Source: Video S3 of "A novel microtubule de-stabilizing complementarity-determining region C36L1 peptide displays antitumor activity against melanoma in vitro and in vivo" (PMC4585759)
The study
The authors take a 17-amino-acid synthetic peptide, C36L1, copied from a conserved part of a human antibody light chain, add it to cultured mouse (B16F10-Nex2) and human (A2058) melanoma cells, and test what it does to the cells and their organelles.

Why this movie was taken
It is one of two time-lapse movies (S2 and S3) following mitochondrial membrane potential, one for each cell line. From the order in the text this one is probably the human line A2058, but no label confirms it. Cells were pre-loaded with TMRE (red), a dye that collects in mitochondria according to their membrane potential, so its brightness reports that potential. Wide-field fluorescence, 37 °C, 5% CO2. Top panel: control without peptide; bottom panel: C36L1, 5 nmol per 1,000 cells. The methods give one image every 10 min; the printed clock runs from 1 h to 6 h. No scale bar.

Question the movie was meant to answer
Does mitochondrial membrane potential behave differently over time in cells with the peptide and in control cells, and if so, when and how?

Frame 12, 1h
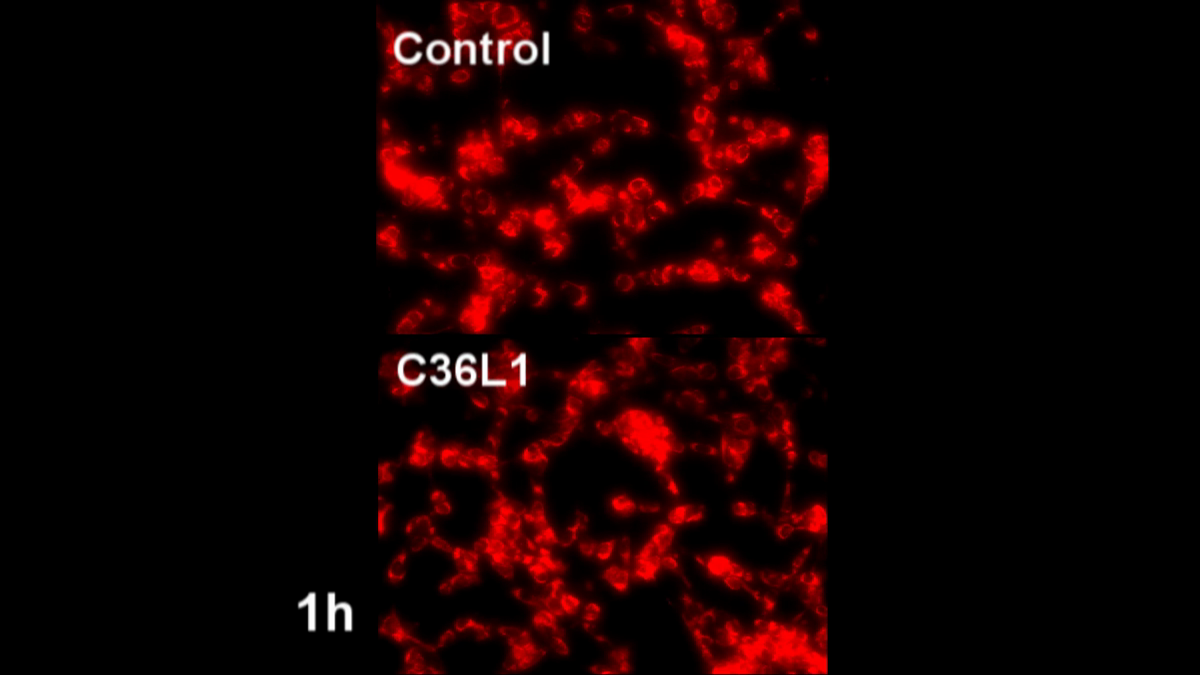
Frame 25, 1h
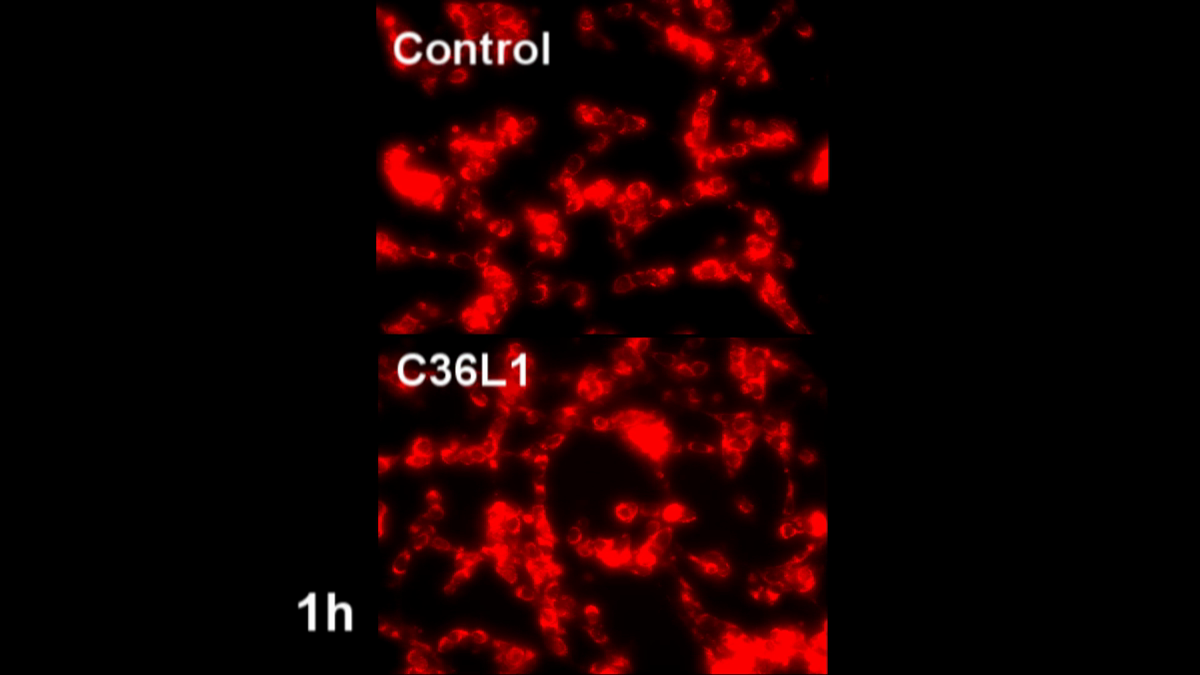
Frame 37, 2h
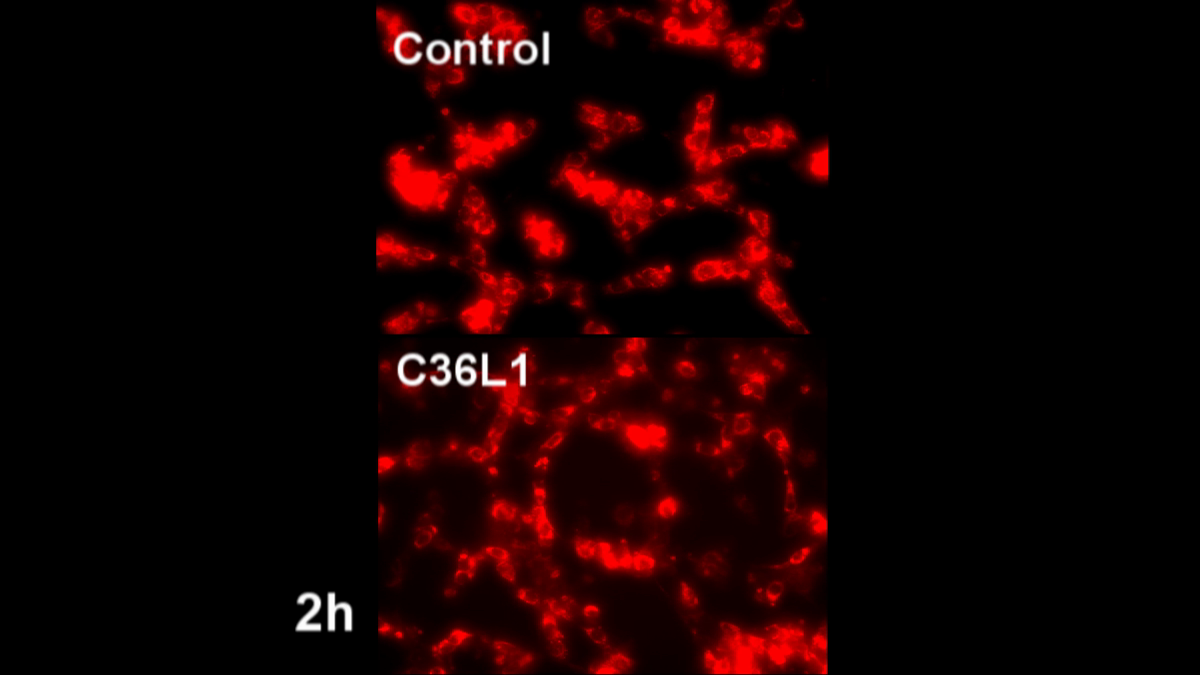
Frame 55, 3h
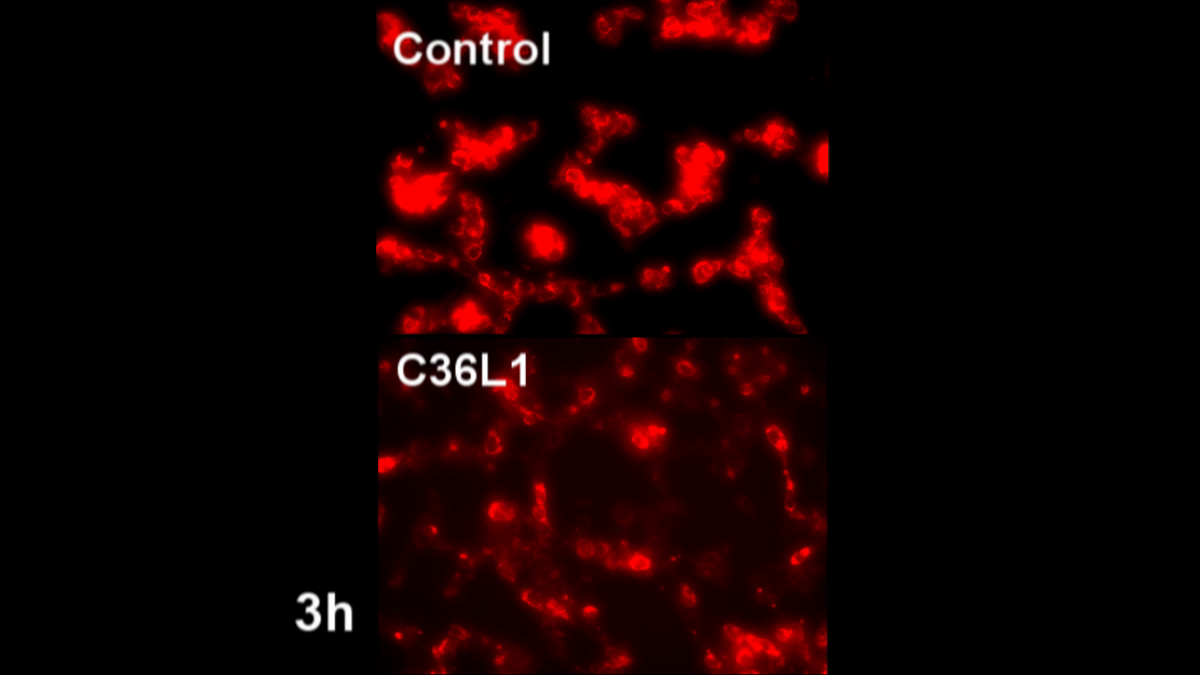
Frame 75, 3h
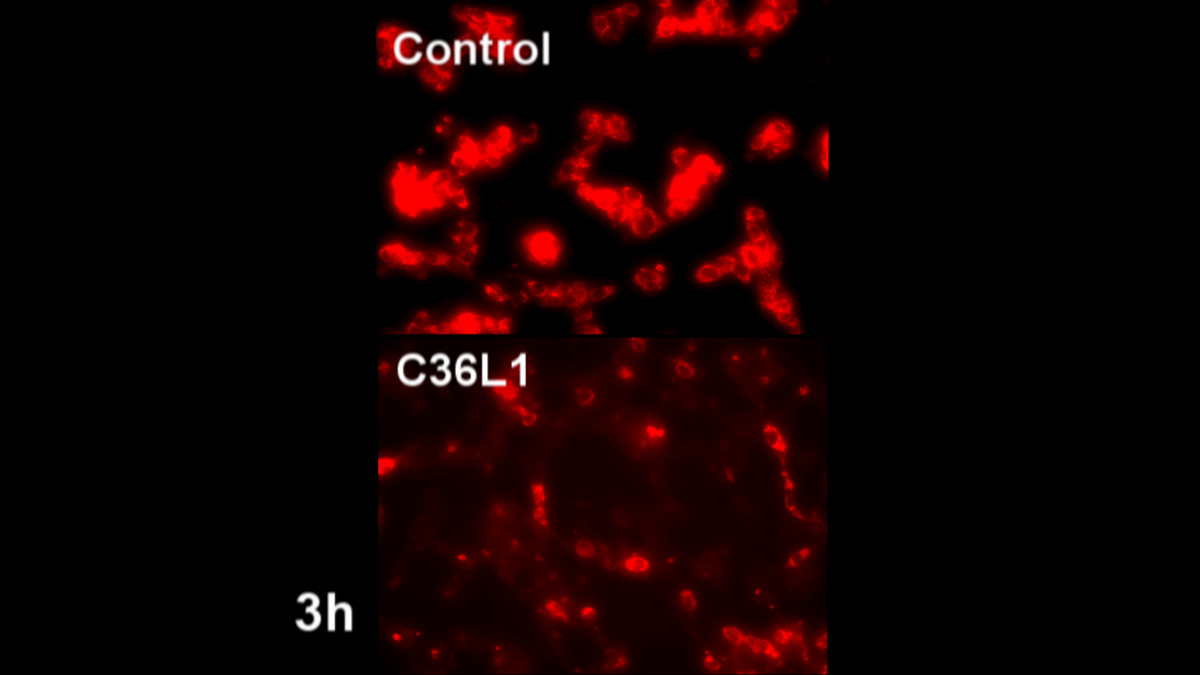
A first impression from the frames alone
Movement stops across the treated population, including cells that still hold mitochondrial charge. Seen: treated cells shift and aggregate like controls during clock 1 h, then almost stop during clock 2 h. Cells with sharp TMRE rings stop as much as ghosts, and the survivors keep their places to the end, while controls go on fusing, splitting and sliding. Established: TMRE follows potential, and a later paper (cited in the summary) links C36L1 to microtubule depolymerisation. Inference: the arrest is probably a shared effect upstream of, or parallel to, depolarisation, such as cytoskeletal seizure or ATP loss. A mitochondria-first reading would miss this, and the arrest may be the more uniform response.

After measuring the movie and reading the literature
Peptide-treated melanoma cells stop moving, charged or not
In one filmed field, melanoma cells given the C36L1 peptide almost stop moving during the second hour on the clock (45 of 46 tracks), and those still bright with the mitochondrial dye slow as much as those that have faded, but which change comes first is clear only in the brightest minority and the cause was not tested.

The deciding tests for cause (tubulin, actin and ATP reporters beside TMRE, and drug comparisons) cannot be run on this movie, so the mechanism stays inference.

What is seen: treated cells freeze. Early in clock hour 1 both panels move alike, pulling into cords and clumps. Treated motion begins to fall near frame 27, is less than half of control at frame 32 and about a quarter by frames 37-42, then sits near the measurement floor while controls keep moving. By frame 60, 45 of 46 treated forward tracks have arrested, against 6 of 46 control tracks. Fading does not fake this: controls dimmed to 12% still read at full speed. Late shifts are stage drift.

Cells still charged slow as much as those that have faded: 0.29 against 0.28 pixels per image in 24 and 26 tracks at frames 37-40. One charged track was then still moving at 1.27; by frames 57-62 the fastest of 7 moved at 0.28. Lasting charge is rare: 3 of 46 forward tracks never lose a quarter of their signal.

Order is weaker than the first reader suggests. Arrest comes before a quarter's TMRE loss, or without it, in 17 of 22 tracks traced back from the end, but these were selected for keeping signal. Unselected, 19 of 46 arrest first, 11 together, 15 after, and the group order is unresolved (P=0.73). The arrest detector also flags 10 of 27 control tracks traced back from frame 60. Dye haze in an empty area rises from frame 7 to 27, so TMRE may not report early changes linearly. Thus 'upstream or parallel' is supported only as 'does not require visible TMRE loss in the same cell'.

Other movies: S1 and S4 phase contrast show treated cells stopping, though both begin slower than control. S5 lacks an untreated arm, and S2, the other TMRE movie, shows no clear arrest. None repeats the charged-cell result.

The paper makes arrest expected: it reports migration inhibition, microtubule loss, raised RhoA and the order microtubule, ER calcium, mitochondria. Its A2058 tubulin signal drops at about 1.5-2 h, near the arrest. Sister peptide Rb44 is reported to act cytoskeleton-first too. What I did not find in print is the cell-by-cell comparison of movement with TMRE. It is a modest supporting detail for the authors' model, from one field per condition and with no scrambled-peptide movie.

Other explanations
1) General energy or ion failure (ATP loss, Ca2+ overload) with TMRE lagging: ~30%, untested. For: the paper puts ER Ca2+ release at ~90 min, before TMRE loss; haze in a cell-free gap rises 15 to 41 grey levels from fr7 to fr27, before or with the slowing. Pre-loaded TMRE could be in the quenching range, where early depolarisation brightens cells. Against: some cells keep sharp rings for hours while immobile.
2) Mitochondria-first within each cell: ~13%. For: 15 of 46 forward tracks arrest after their own TMRE fall. Against: charged tracks slow as much.
3) Living cells pinned by dead neighbours: ~5% as main cause. For: many survivors lie in chains or clumps; isolated and attached survivors were not compared. Against: sparser cells in S1 and S4 also stop.
4) Artefact of fading, haze or repeated frames: ~2%. Against: dimming control and phase contrast.

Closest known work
Nearest: PMC4585759 (source, opened): same peptide; reports migration inhibition, microtubule loss and delayed TMRE collapse. Left as new: slowing of cells in S3 at the toxic dose, compared with each cell's TMRE.
PMC6355703 (opened, keyword passages): sister CDR peptide Rb44; microtubule depolymerisation, actin degradation, then mitochondrial depolarisation in B16F10-Nex2; no motility tracking in the passages seen.
PMC5974174 (opened, keyword passages): C36L1 and MIF-CD74 in macrophages and dendritic cells; no tumour cell arrest in the passages seen.
PMC7399486 (not opened, abstract only): microtubule loss, GEF-H1, RhoA and migration; different cells and stimulus.
PMC3909296 (not opened, abstract only): salinomycin slows cancer cell migration by single-cell tracking.

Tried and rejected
Stage drift: measured and subtracted. Fading and haze: simulated on control, speed preserved. Arrest thresholds 0.45 and 0.6 px: rejected as evidence of order, since they flag 20 and 29 of 46 control forward tracks; 0.35 flags 6 of 46, but 10 of 27 control tracks traced back from fr60. Two scripts failed and were rerun. S2 block matching is dominated by background; object tracks are still weak. S1 control matching is poor (about half or fewer of windows matched), so its control speed is approximate. TMRE is clipped in up to ~3% of treated pixels near the peak, so small early drops in the brightest clumps cannot be seen.

